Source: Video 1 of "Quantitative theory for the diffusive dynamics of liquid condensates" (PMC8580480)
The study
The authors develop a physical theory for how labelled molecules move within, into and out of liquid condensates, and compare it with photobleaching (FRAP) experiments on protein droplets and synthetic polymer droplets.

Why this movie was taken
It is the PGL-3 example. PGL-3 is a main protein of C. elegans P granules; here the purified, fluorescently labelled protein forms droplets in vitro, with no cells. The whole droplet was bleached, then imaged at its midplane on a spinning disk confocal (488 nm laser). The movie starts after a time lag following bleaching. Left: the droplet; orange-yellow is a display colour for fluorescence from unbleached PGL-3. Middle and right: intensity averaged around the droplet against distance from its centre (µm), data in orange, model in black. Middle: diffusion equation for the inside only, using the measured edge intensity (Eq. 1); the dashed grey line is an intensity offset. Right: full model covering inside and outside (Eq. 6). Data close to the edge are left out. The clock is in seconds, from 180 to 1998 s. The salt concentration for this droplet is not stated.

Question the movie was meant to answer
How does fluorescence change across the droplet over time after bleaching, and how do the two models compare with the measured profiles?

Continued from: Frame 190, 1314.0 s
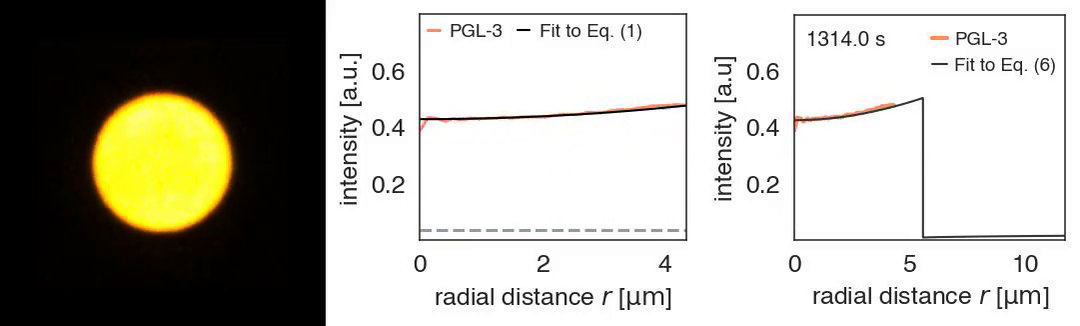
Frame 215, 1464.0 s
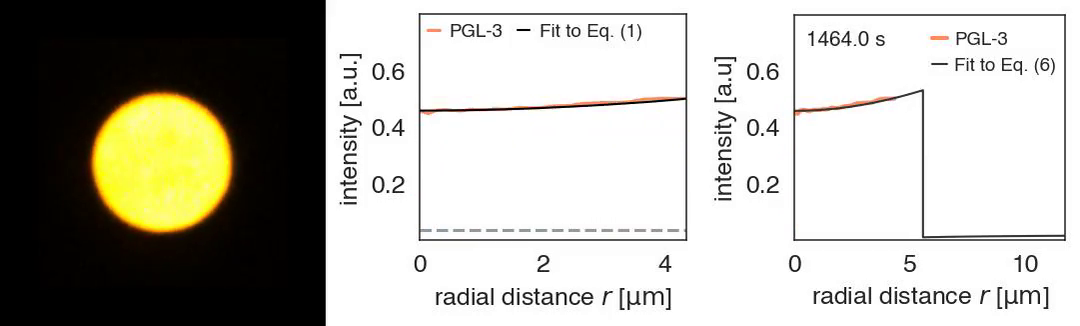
Unbleached PGL-3 is still replacing bleached protein, but net entry has slowed further and the interior keeps evening out. Over 150 s, the measured signal rises by about 0.03 near the centre, to roughly 0.46, but by slightly less at 4.3 µm, to about 0.50. Their difference falls to just over 0.04, and above the offset the core now holds just over 90% of the outer value.

The outer region gains about 0.0013-0.0016 every 10 s, roughly a third of its earliest pace. Slower filling with a shallower gradient again gives about 0.013 µm²/s, so the dense phase probably remains equally fluid; its size also holds. A rough exponential plateau now comes out at 0.65-0.7, leaving perhaps 30% of the exchange to go. At 1464 s the whole profile jumps by about 0.008 within 6 s, too fast for this exchange and probably a measurement fluctuation.

Eq. 6's shortfall near 4 µm closes during this interval, and from about 1400 s its curve lies slightly above the data. Eq. 1 stays within the scatter.

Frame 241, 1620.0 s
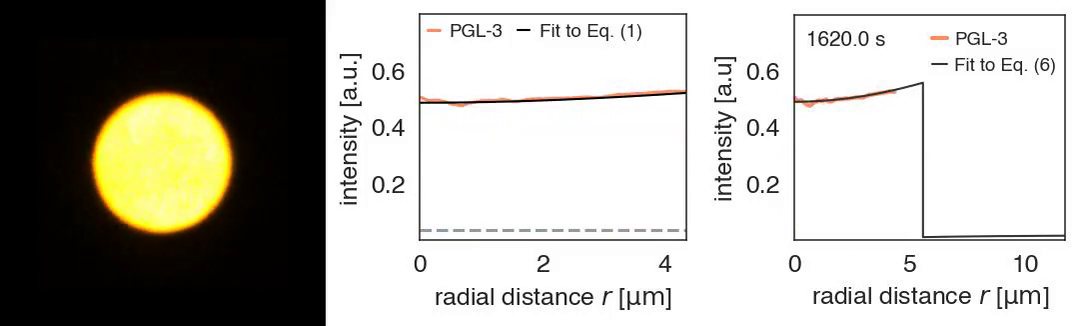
Unbleached PGL-3 is still entering and replacing bleached protein, with the interior now close to even but not yet at balance with its surroundings. Over 156 s, the measured signal rises by about 0.03 near the centre, to roughly 0.49, and by about 0.025 at 4.3 µm, to nearly 0.53. Their difference is about 0.04, and above the offset the core holds about 92% of the outer value.

The outer region still gains 0.0016-0.0018 every 10 s, so this interval shows no further slowing. The 0.65-0.7 plateau is therefore only a loose extrapolation. Rate and gradient again give about 0.013 µm²/s, and the droplet keeps its size, so the liquid shows no sign of hardening.

The whole measured profile wobbles by up to 0.005 from one image to the next, too fast for slow exchange and probably a measurement fluctuation. Eq. 6 now averages about 0.002-0.003 above the data at every radius. This supports entry easing faster than predicted, but only weakly, given the wobble.

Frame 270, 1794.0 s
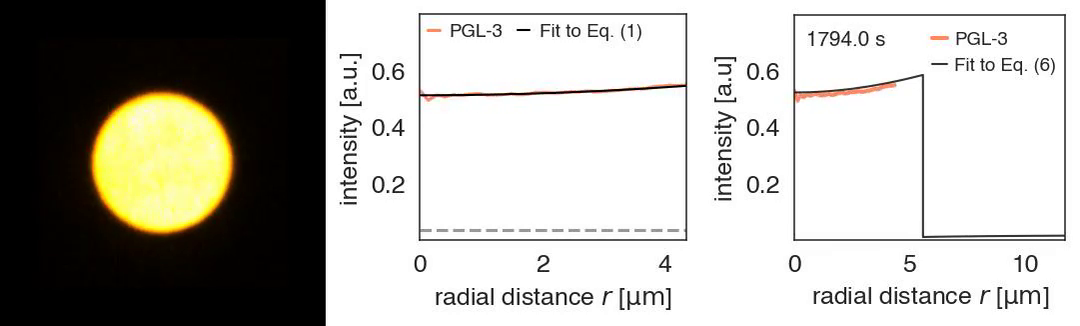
Unbleached PGL-3 is still entering and replacing bleached protein, but the droplet is filling slowly and its interior is nearly even. Over 174 s, the measured signal rises by about 0.025 near the centre, to just over 0.51, and by slightly less at 4.3 µm, to nearly 0.55. Their difference is just over 0.035, and above the offset the core holds about 93% of the outer value. Rate and gradient still give about 0.013 µm²/s, and size holds, so the droplet shows no sign of hardening.

Eq. 6 has pulled away from the data at nearly every radius: its excess grows from about 0.003 to about 0.012 by roughly 1715 s and then holds. This strengthens the idea that net gain is easing faster than the full model predicts. Because the whole profile falls short while Eq. 1 still fits, the discrepancy probably lies in supply rather than internal diffusion. A limited pool of unbleached protein outside could cause it; slow imaging bleaching or focus drift could too.

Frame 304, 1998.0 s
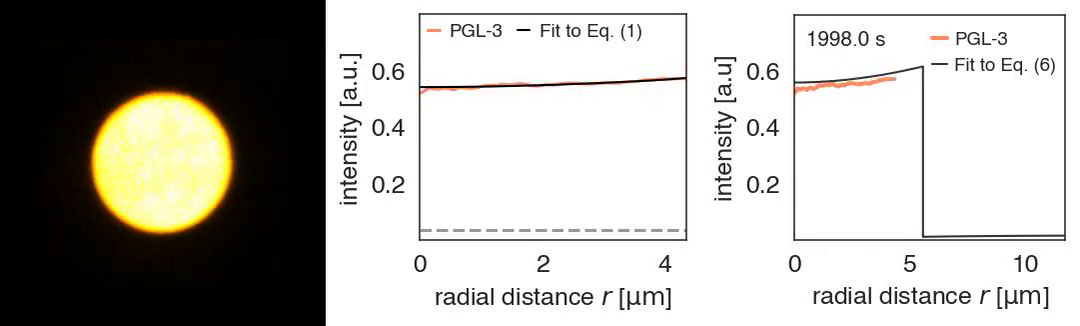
Unbleached PGL-3 is still entering when the movie ends, so exchange with the dilute phase remains unfinished although the interior is almost even. Over 204 s, the measured signal rises by about 0.025 throughout, to roughly 0.54 near the centre and just under 0.575 at 4.3 µm. The outer region gains about 0.0013 every 10 s, just over a quarter of its earliest pace. Their difference stays between 0.035 and 0.04, and the core still holds about 93% of the outer value. Rate and gradient again give about 0.013 µm²/s, with size unchanged, so this droplet shows no hardening over half an hour.

Eq. 1 stays within the scatter, supporting simple diffusion inside. Eq. 6 remains above the data, by about 0.01 for most of the interval and nearly 0.02 in the last minute, when the measured profile almost stops rising. It probably overestimates late supply. The study's two synthetic polymer droplets, which recover in seconds, end with the same kind of excess, so the cause may be a shared assumption or imaging effect rather than a property of PGL-3. Slow filling of an almost mixed droplet points to supply as the main limit; without outside data, dilute-phase transport and interface resistance cannot be separated.

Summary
A droplet of purified PGL-3 is a dense liquid that constantly exchanges molecules with a dilute solution. After bleaching, unbleached PGL-3 replaced the dark protein passively. At 180 s the signal was about 0.05 at the centre and 0.14 at 4.3 µm: molecules had entered from all sides but had barely reached the core.

Until about 340 s the profile rose nearly in parallel, as inward diffusion passed on what the surface received. By 636 s the core held about 70% of the outer recovery (above the offset), by 1176 s about 87%, and by 1998 s about 93%. Meanwhile the outer gain fell from nearly 0.005 to about 0.0013 per 10 s, with slowing already clear by 430-490 s, probably because more of the departing molecules were unbleached.

At the end, signal had reached about 0.54-0.575 and recovery was unfinished. The nearly mixed interior was therefore still filling, which points to supply from outside or across the interface as the main late limit. The radius stayed constant to within about 2%, favouring one-for-one exchange over growth.

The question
The movie answers the question clearly inside the droplet and partly for the whole system. Fluorescence rises smoothly from the edge inward, steep at 180 and 342 s, shallower at 636 s and nearly flat by 1998 s, without a sharp front.

Eq. 1 starts from the measured profile, so its match at 180 s is built in. It then stays within about 0.01 of the data over nearly the whole profile, running slightly high near the centre from about 700 to 1300 s, which supports simple internal diffusion. It takes the measured edge as given, so it does not explain supply. Eq. 6 captures the course too, but with a systematic drift: near 4 µm it falls low from about 300 s, by up to 0.016-0.018 between roughly 570 and 940 s, crosses the data near 1400 s, and ends nearly 0.02 high at every radius. Its interface jump and outside profile are untested here, because no outside data are plotted.

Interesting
1. Mobility seems constant. Fitting spherical diffusion to the profiles gives about 0.0135 µm²/s for the whole movie and 0.012-0.015 in separate stretches, so there is no hardening over half an hour. Bead tracking elsewhere put PGL-3 condensate viscosity near 3.3 Pa·s (PMC13121748); a sphere of about 5 nm radius would then diffuse at roughly 0.013 µm²/s, in good agreement, although salt here is unknown. Confidence is fairly high for constancy. Bleaching droplets of different ages, over hours, would test ageing.

2. Supply seems slow. Eq. 6's small outside values and the early filling rate imply only a few tenths of a µm²/s outside, whereas a dilute condensate protein, LAF-1, has been measured at about 94 µm²/s (PMC11424094). Interface resistance is one candidate: additional slow coarsening of PGL-3 condensates has been attributed to it (PMC11424094). Assemblies in the dilute phase are another, since PGL-3's structured domains form oligomers (PMC13121748); competing neighbouring droplets are a third. Confidence is low: outside values lie close to the axis. Measuring dilute-phase diffusion by fluorescence correlation spectroscopy, partitioning, and recovery against droplet size would help separate these.

3. Eq. 6's mismatch is not special to PGL-3. In the study's CMD/PLYS and PLYS/ATP droplets, recovering over seconds, the full model likewise runs low toward the edge midway and high at the end. A shared cause, such as a limited unbleached pool, an idealised surrounding volume or imaging bleaching, is therefore more likely than protein-specific ageing. The pattern is clear, its cause is not. Varying the imaging interval, following an unbleached control droplet and changing the surrounding volume would distinguish these.

